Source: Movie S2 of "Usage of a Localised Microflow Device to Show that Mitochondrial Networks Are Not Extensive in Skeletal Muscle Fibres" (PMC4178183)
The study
The authors isolate single fibres from the flexor digitorum brevis (FDB) muscle of adult C57BL/6 mice and use a microflow pipette, which delivers a solution to a small area and sucks it away again, to test whether mitochondria in a fibre are connected to each other.

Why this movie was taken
FCCP (100 µM), an uncoupler that depolarises mitochondria, is applied from the side to two sites on one fibre, one after the other, usually for about 2 min each. The fibre is loaded with TMRE, a dye reporting mitochondrial membrane potential; the colour bar runs from black (low) to white (high). A bright white halo is sulforhodamine B in Tyrode solution, showing the area reached by the pipette flow. Main area: enlarged view, which shows different stretches of the fibre at the start and end. Red box: whole fibre. White timer (min:s): time from FCCP at site one; blue timer: from FCCP at site two. Confocal images, generally every 5 or 7 s, room temperature. No scale bar is described; FDB fibres are about 600–800 µm long.

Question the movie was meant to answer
Does the TMRE signal change when FCCP is applied locally, and if so where along and across the fibre, when, and is any change reversible?

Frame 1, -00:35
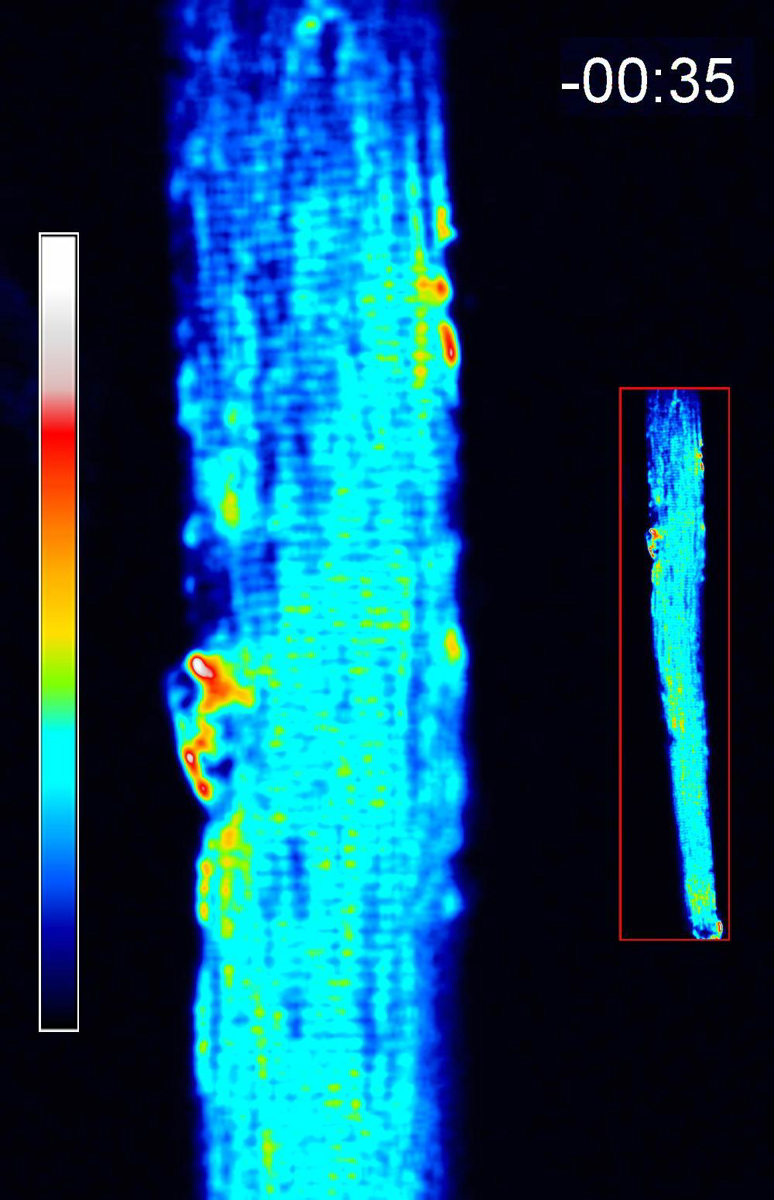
This is a resting skeletal muscle fibre, a single long multinucleate cell whose mitochondria supply ATP to the contractile apparatus. Their respiratory chains pump protons out of the matrix, and the resulting inside-negative potential drives ATP synthase and draws in the cation TMRE.

Thirty-five seconds before FCCP, the mitochondria are energised along the whole imaged length, and no sulforhodamine halo is present. TMRE lies in fine, regularly repeated transverse rows crossed by lengthwise streaks. This fits what is known from other work on fast fibres, where mitochondria sit mostly in the I bands beside the Z-lines, with some running between myofibrils. The strongest signal comes from clusters at the fibre's edge, probably subsarcolemmal mitochondria, some perhaps gathered around nuclei. Densely packed mitochondria would look brighter without being more polarised. The weaker signal toward one end could likewise reflect focal depth or dye loading, so each region is best compared with its own baseline.

FCCP will carry protons back across the inner membrane and collapse the potential where it reaches. If mitochondria are electrically continuous over long distances, TMRE loss should extend beyond the superfused zone; if they work as separate or short units, it should stay local. FCCP diffusing inside the fibre could also broaden the response.

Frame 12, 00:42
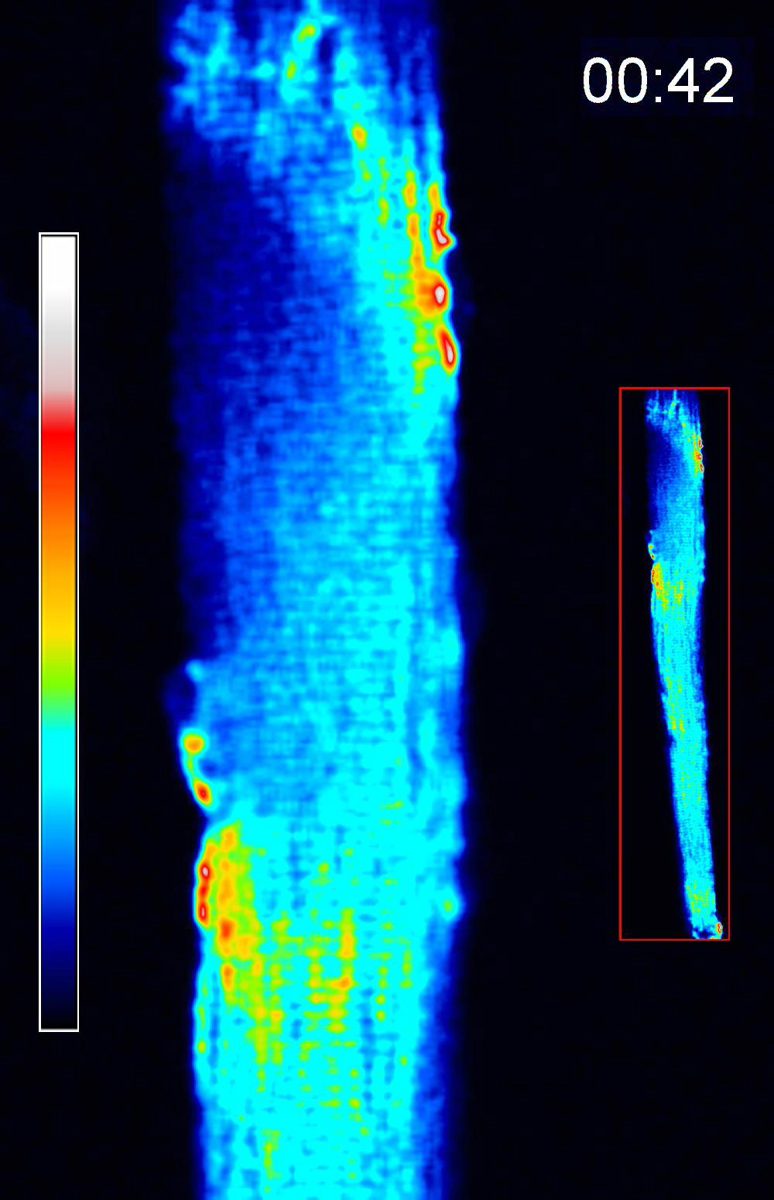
FCCP is depolarising mitochondria from the exposed flank inward, within the stretch the pipette flow washes. The sulforhodamine halo lit that stretch from -00:21 to -00:14, lying against about 34 transverse rows of the near flank, and was gone before FCCP began. Little has changed at 7 s, but by 14 s mitochondria along that edge have lost their TMRE pattern, and part of the bright edge cluster has gone. By 42 s, where loss is fastest, more than half the TMRE has gone from about a quarter of the fibre's width, with weaker loss to about half the width.

Just ahead of this zone, mitochondria gain TMRE: first across the fibre, cresting in the far quarter at 21 s, then in the far-edge clusters and in rows beyond the zone's lengthwise border. This shifting crest probably reflects dye released by depolarised mitochondria and recaptured by energised neighbours, since total signal in the zone hardly changes until after 14-21 s. Some hyperpolarisation can't be excluded.

Along the exposed flank, the half-loss limits at 35-42 s match the halo's ends to within about a row, and the more distant fibre stays bright. Both argue against fibre-long electrical coupling. The tens-of-seconds spread inward fits FCCP diffusion better than near-instant electrical conduction, but slow dye redistribution could mask a faster voltage change, and coupling over a few rows remains possible.

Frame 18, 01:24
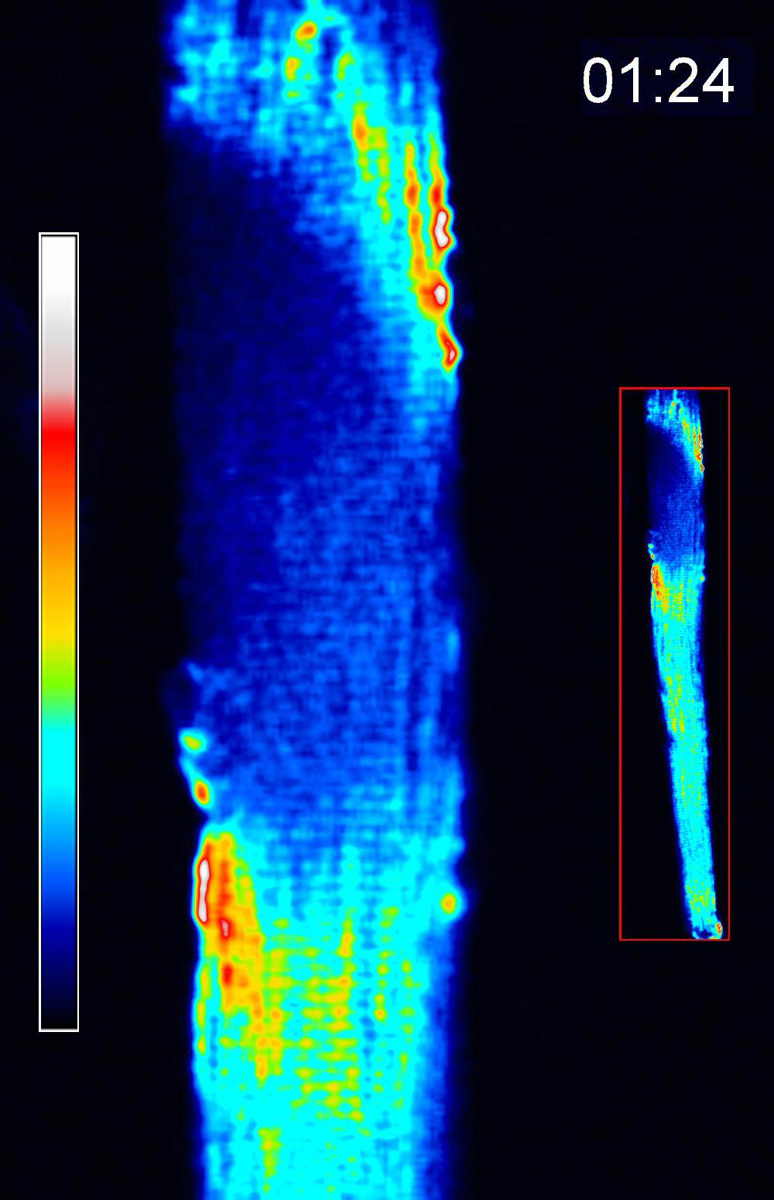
FCCP's depolarisation is now crossing the fibre far more readily than it travels along it. Over these 42 s, mitochondria in the middle of the affected zone lose TMRE steadily, and the loss reaches the far flank. Faint transverse rows persist in its far half, so those mitochondria probably keep part of their potential. Toward the nearer fibre end the border stays oblique, sparing the bright far-edge clusters.

Lengthwise, the loss barely advances. The borders steepen as the zone empties, while mitochondria just outside gain TMRE, including the clusters on both flanks beyond the opposite border. This supports recapture of released dye by polarised neighbours.

A long, electrically continuous network should let depolarisation leak well past the border; instead the distant fibre stays bright. Coupling across the fibre might explain the transverse spread, but its slowness fits inward diffusion of FCCP, possibly with flow reaching around the fibre, and the lengthwise limits probably follow the edges of the stream.

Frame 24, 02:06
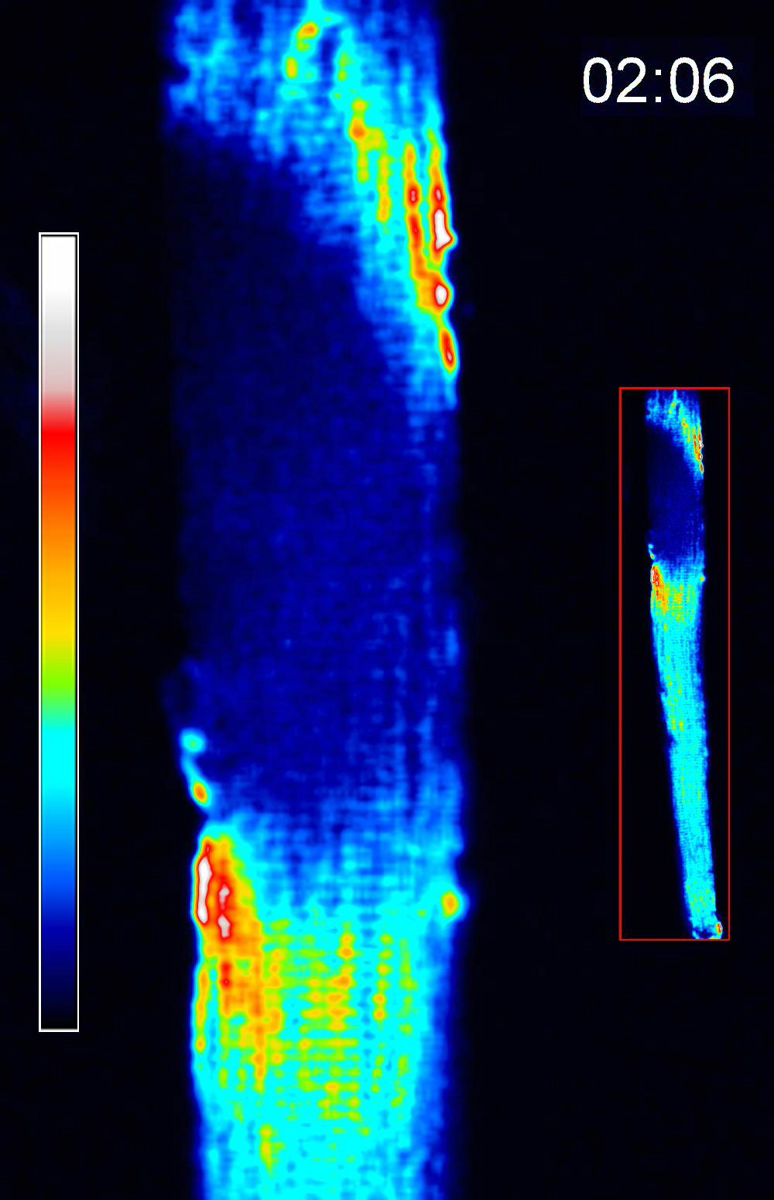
FCCP has now depolarised almost all mitochondria across the fibre within the affected zone. The far half, which still held weak TMRE, empties progressively from the exposed side, fastest until about 01:52 and then more slowly. Its transverse rows mostly dissolve into a low, even signal, probably dye left in the cytosol or bound nonspecifically. Faint lengthwise rows near the far flank are the last to fade, so those mitochondria may keep a little potential where FCCP arrives last.

The lengthwise limits hardly move, despite a slight loss at the margins. Just beyond the border toward the longer stretch of fibre, near-flank clusters and several myofibrillar rows gain a little more TMRE, consistent with continued dye recapture.

Polarised mitochondria thus sit close to collapsed ones for over a minute, further weakening the case for long-range electrical coupling along the fibre. The graded margins still allow short-range coupling or a shallow FCCP gradient. No recovery is visible yet, so reversibility remains untested.

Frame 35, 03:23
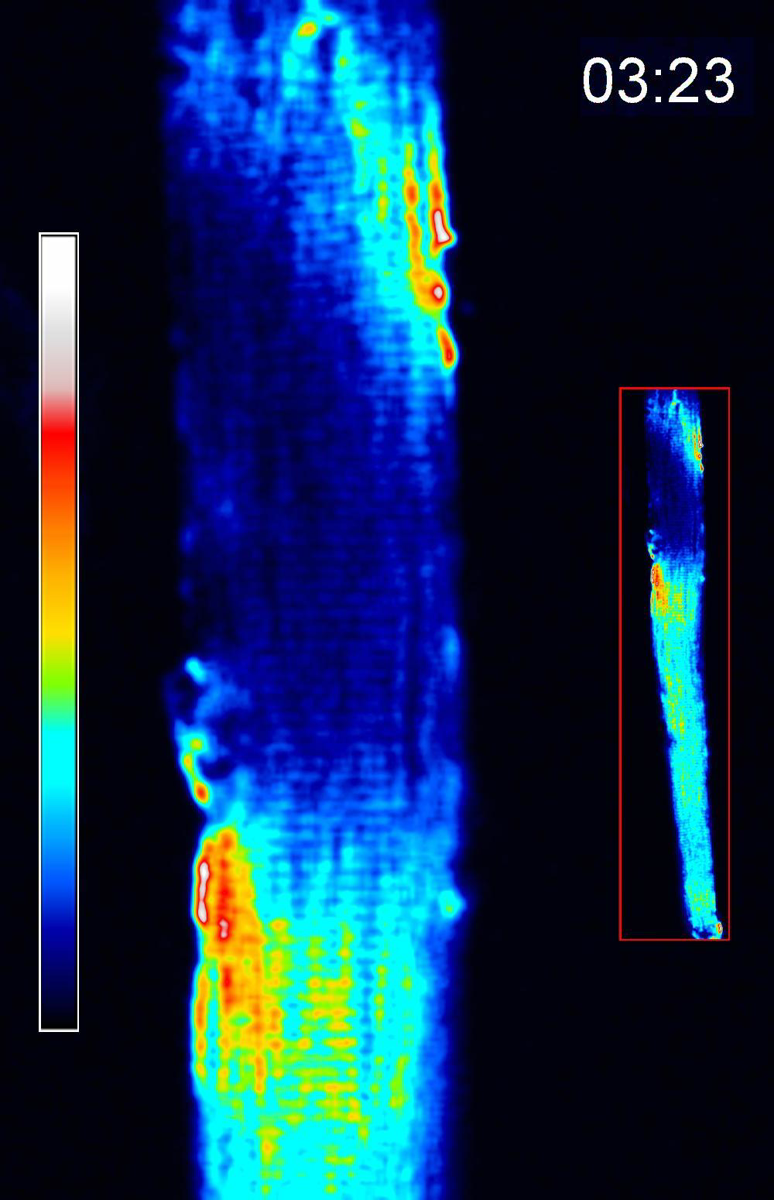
Mitochondria in the depolarised zone are beginning to repolarise, consistent with FCCP delivery ending after its usual 2 min, although the switch-off itself isn't visible. The change comes abruptly. At 02:13 the even interior haze falls by about 30% in one 7 s step. By 02:20 near-flank clusters just inside the longer stretch's border regain TMRE, small spots return along the exposed flank, and a far-flank cluster brightens. Fine transverse rows then re-emerge across the dim interior, although the overall signal stays at about a fifth of its starting level. By about 02:27 their contrast, relative to the local mean, has roughly doubled to near its pre-FCCP value. Mitochondria are probably drawing residual cytosolic dye back into their matrices, which supports the earlier reading of that haze, though a small focus shift as the flow stops could sharpen the rows.

After this early step, recovery is slow and clearest near the borders, where polarised neighbours could supply dye. The far-edge clusters outside the zone dim by about a tenth, while TMRE rises slightly in rows farther along the longer stretch, suggesting outward redistribution too. The short end also dims, most on its near-flank side, perhaps from dye loss or residual FCCP.

Depolarisation is therefore at least partly reversible. Row contrast suggests the interior has regained much of its potential with little dye left to report it, so TMRE brightness understates the recovery. Some residual uncoupling remains possible.

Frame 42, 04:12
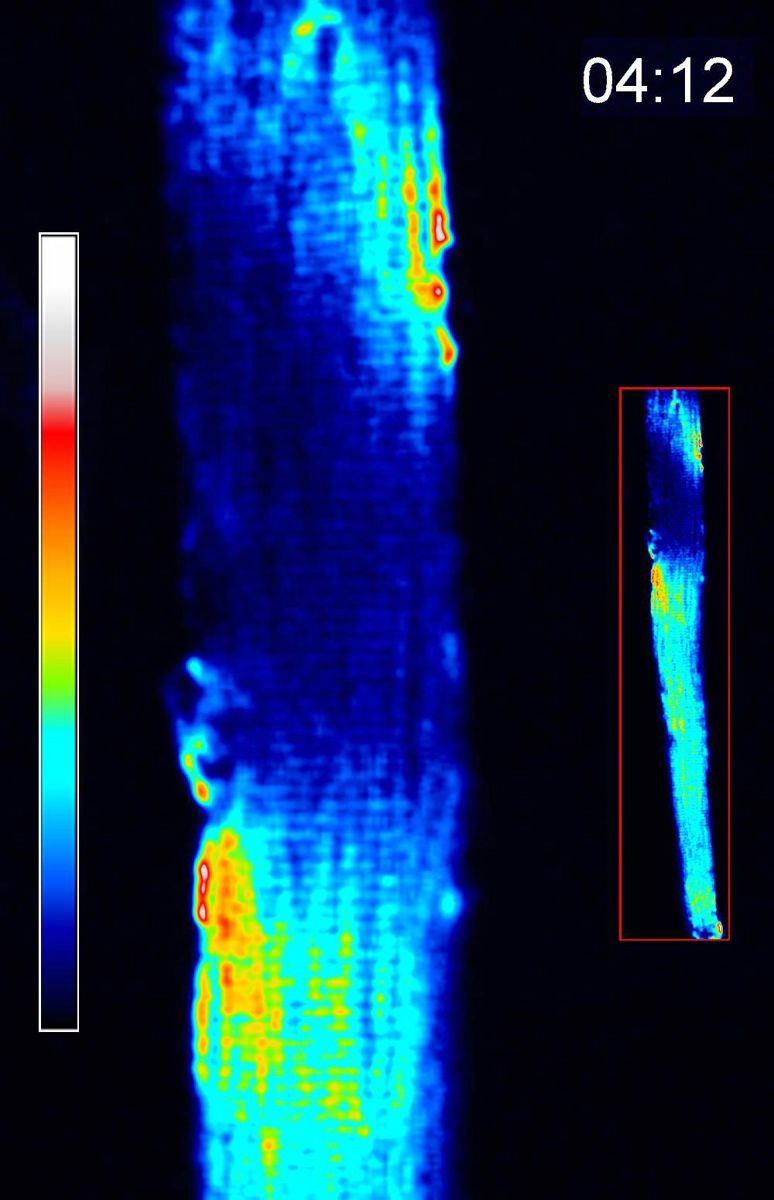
The mitochondria in the treated zone have nearly stopped regaining TMRE. After the quick early step, fine transverse rows remain visible across the dim interior through these 49 s, but they barely brighten, and both lengthwise borders hold their position to within about a row. Relative to the low local signal, the rows are nearly as distinct as before FCCP, and they lie in largely the same places. This suggests that the mitochondria concentrate what dye they have, so too little dye now explains the plateau better than persistent depolarisation, although lingering FCCP or incomplete respiratory recovery could still contribute.

Dye shortage is plausible because mitochondria outside the zone still hold much of the TMRE. Polarised matrices trap it strongly, so net diffusion back over many sarcomeres should be slow even if the potential has recovered. The brightest near-flank cluster beside the longer stretch dims by about a tenth, probably through gradual redistribution, though bleaching or leakage to the bath could contribute, and no matching gain appears in the zone.

The lasting border therefore shows slow dye exchange along the fibre, and no longer measures electrical coupling cleanly.

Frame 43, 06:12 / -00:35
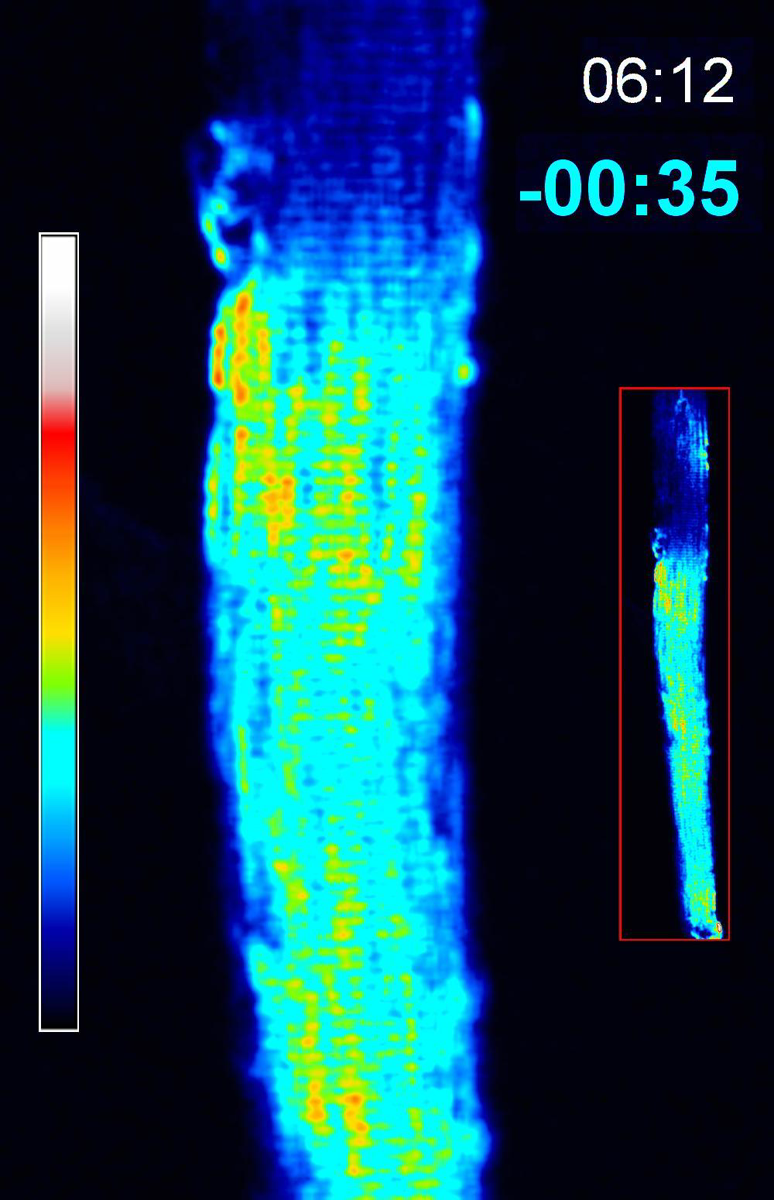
Mitochondria along the longer stretch remain energised and now provide the baseline for the second FCCP site, 35 s before delivery. The view has moved along the fibre, so the apparent filling-in of the dark zone is not recovery: the whole-fibre image shows that zone still dim, with its border in place beside the same near-flank clusters.

Over these two minutes, those clusters dim by about a fifth while neighbouring rows deeper in the fibre and toward the far flank brighten, consistent with dye slowly evening out among polarised mitochondria. The rest of the longer stretch also brightens by roughly a tenth, as far as its distant tip, so part of the gain may be a change of focus. Rows just inside the zone gain more than that, suggesting modest recovery.

The untreated short end has dimmed by about a third. Because this happens across the same break in which the view changed, and its texture changes too, a shift of focal plane may explain much of it. Its mitochondria may also have lost dye to the depleted zone or bath, or be partly depolarised by residual FCCP or declining health; TMRE alone can't distinguish these. The longer stretch shows no such decline, so there is no sign of depolarisation spreading along the whole fibre. Site two must be judged against this redistributed dye pattern.

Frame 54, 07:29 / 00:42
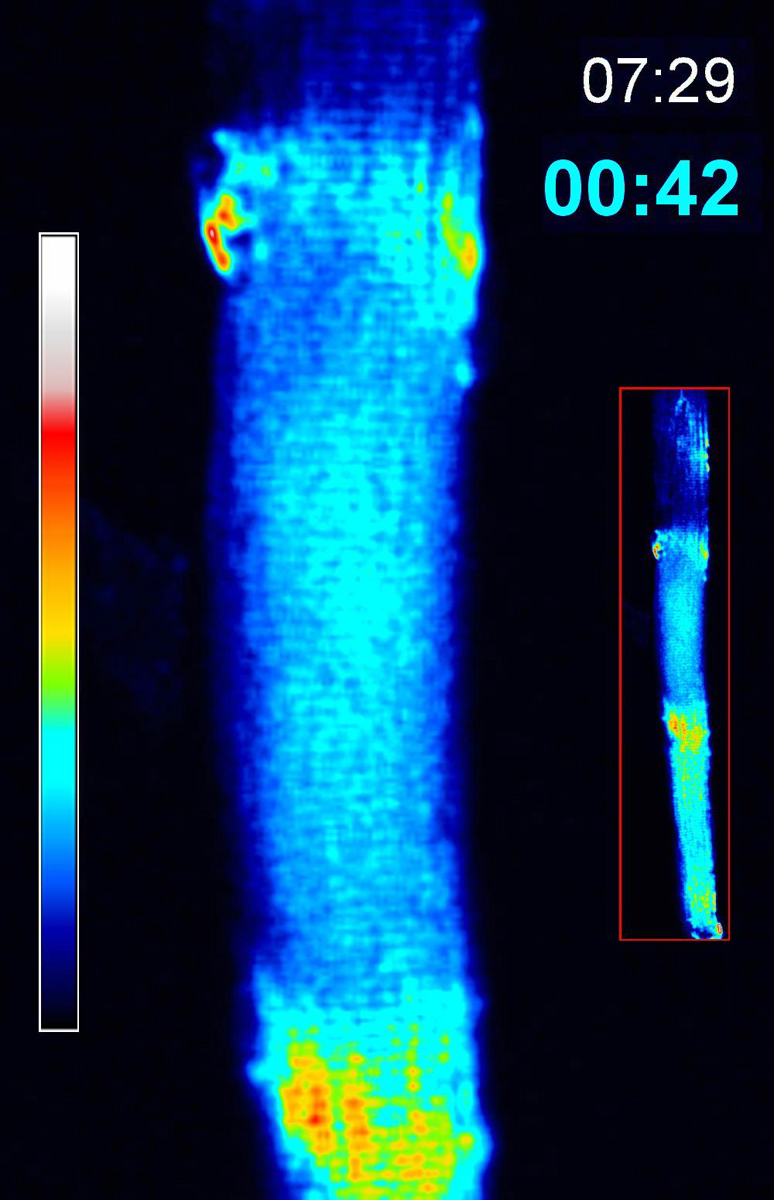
FCCP at site two is depolarising another local set of mitochondria, and their released TMRE reveals recovery at the edge of site one. Before delivery, the sulforhodamine halo marked the flow against a limited stretch of the near flank. Within 7 s of FCCP that flank starts losing its mitochondrial pattern while interior rows gain dye. The crest reaches the far half by 14 s, against 21 s at site one, and is gone by 28 s, by which time the rows in the core have lost about half their contrast. The core's overall signal falls no faster than at site one, so the rows dissolve well before the dye leaves. By 42 s a haze remains, brightest in the core, probably released dye leaving through the sarcolemma.

Mitochondria in site one's margin, dim before, now take up TMRE strongly, especially flank clusters. They must be polarised, so dye shortage explains at least part of the earlier plateau there; site one's deeper interior remains untested.

Mitochondria beyond the opposite border also gain dye, and the distant fibre stays bright. Loss extends modestly past the halo at both ends, allowing FCCP spread or short-range coupling, but not fibre-long coupling.

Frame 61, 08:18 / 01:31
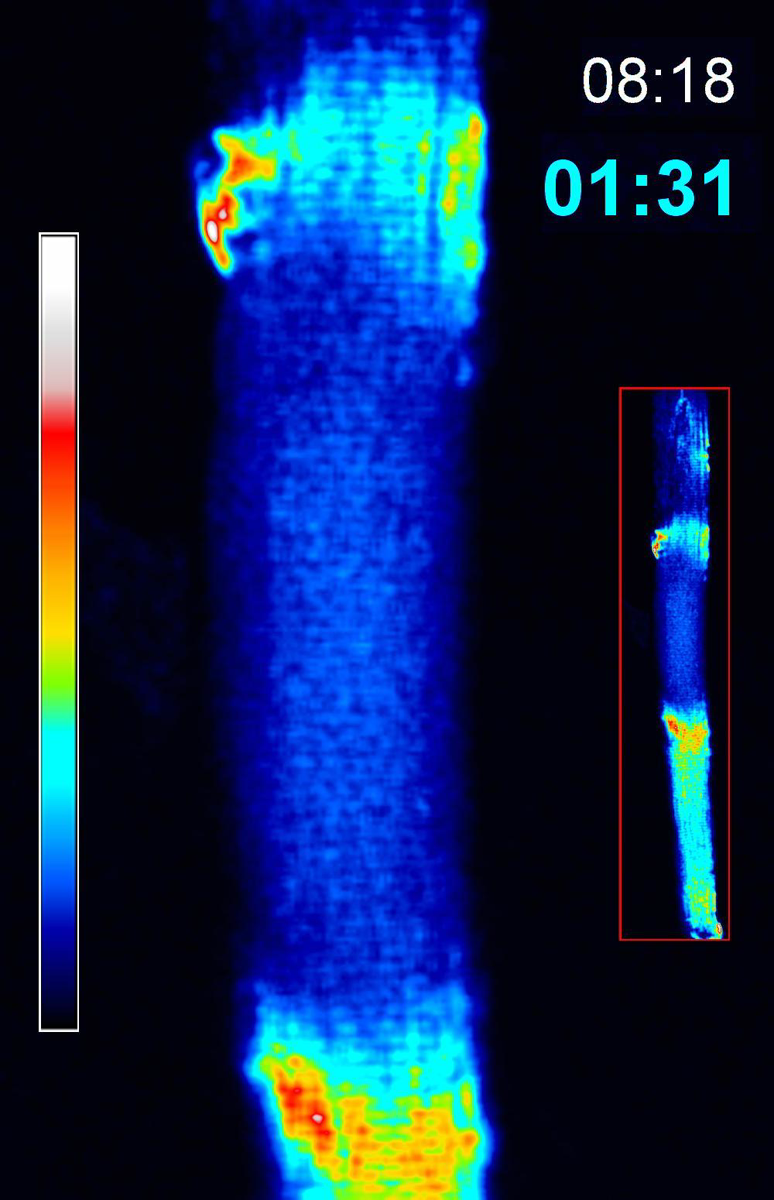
The depolarised mitochondria at site two have largely finished releasing TMRE, and the freed dye is now draining from the cytosol. The haze falls steadily over these 49 s and ends dimmest along both flanks and just inside both lengthwise borders, with more left in the core. That pattern suggests two exits: across the sarcolemma to the bath, and along the fibre into polarised mitochondria. Fine transverse texture remains, which could be bound dye or slight residual potential.

In site one's margin, TMRE uptake extends deeper into the formerly dark zone, where it sits in clear transverse rows, and intensifies in clusters on both flanks, so recovered potential reaches farther than the earlier edge. The remaining deep interior stays dim and undecided. Beyond the opposite border, the near-flank cluster and neighbouring rows also gain dye, while the rows closest to FCCP lose about a third of theirs.

Both borders move only by a few rows and the distant fibre stays bright, again arguing against fibre-long coupling.

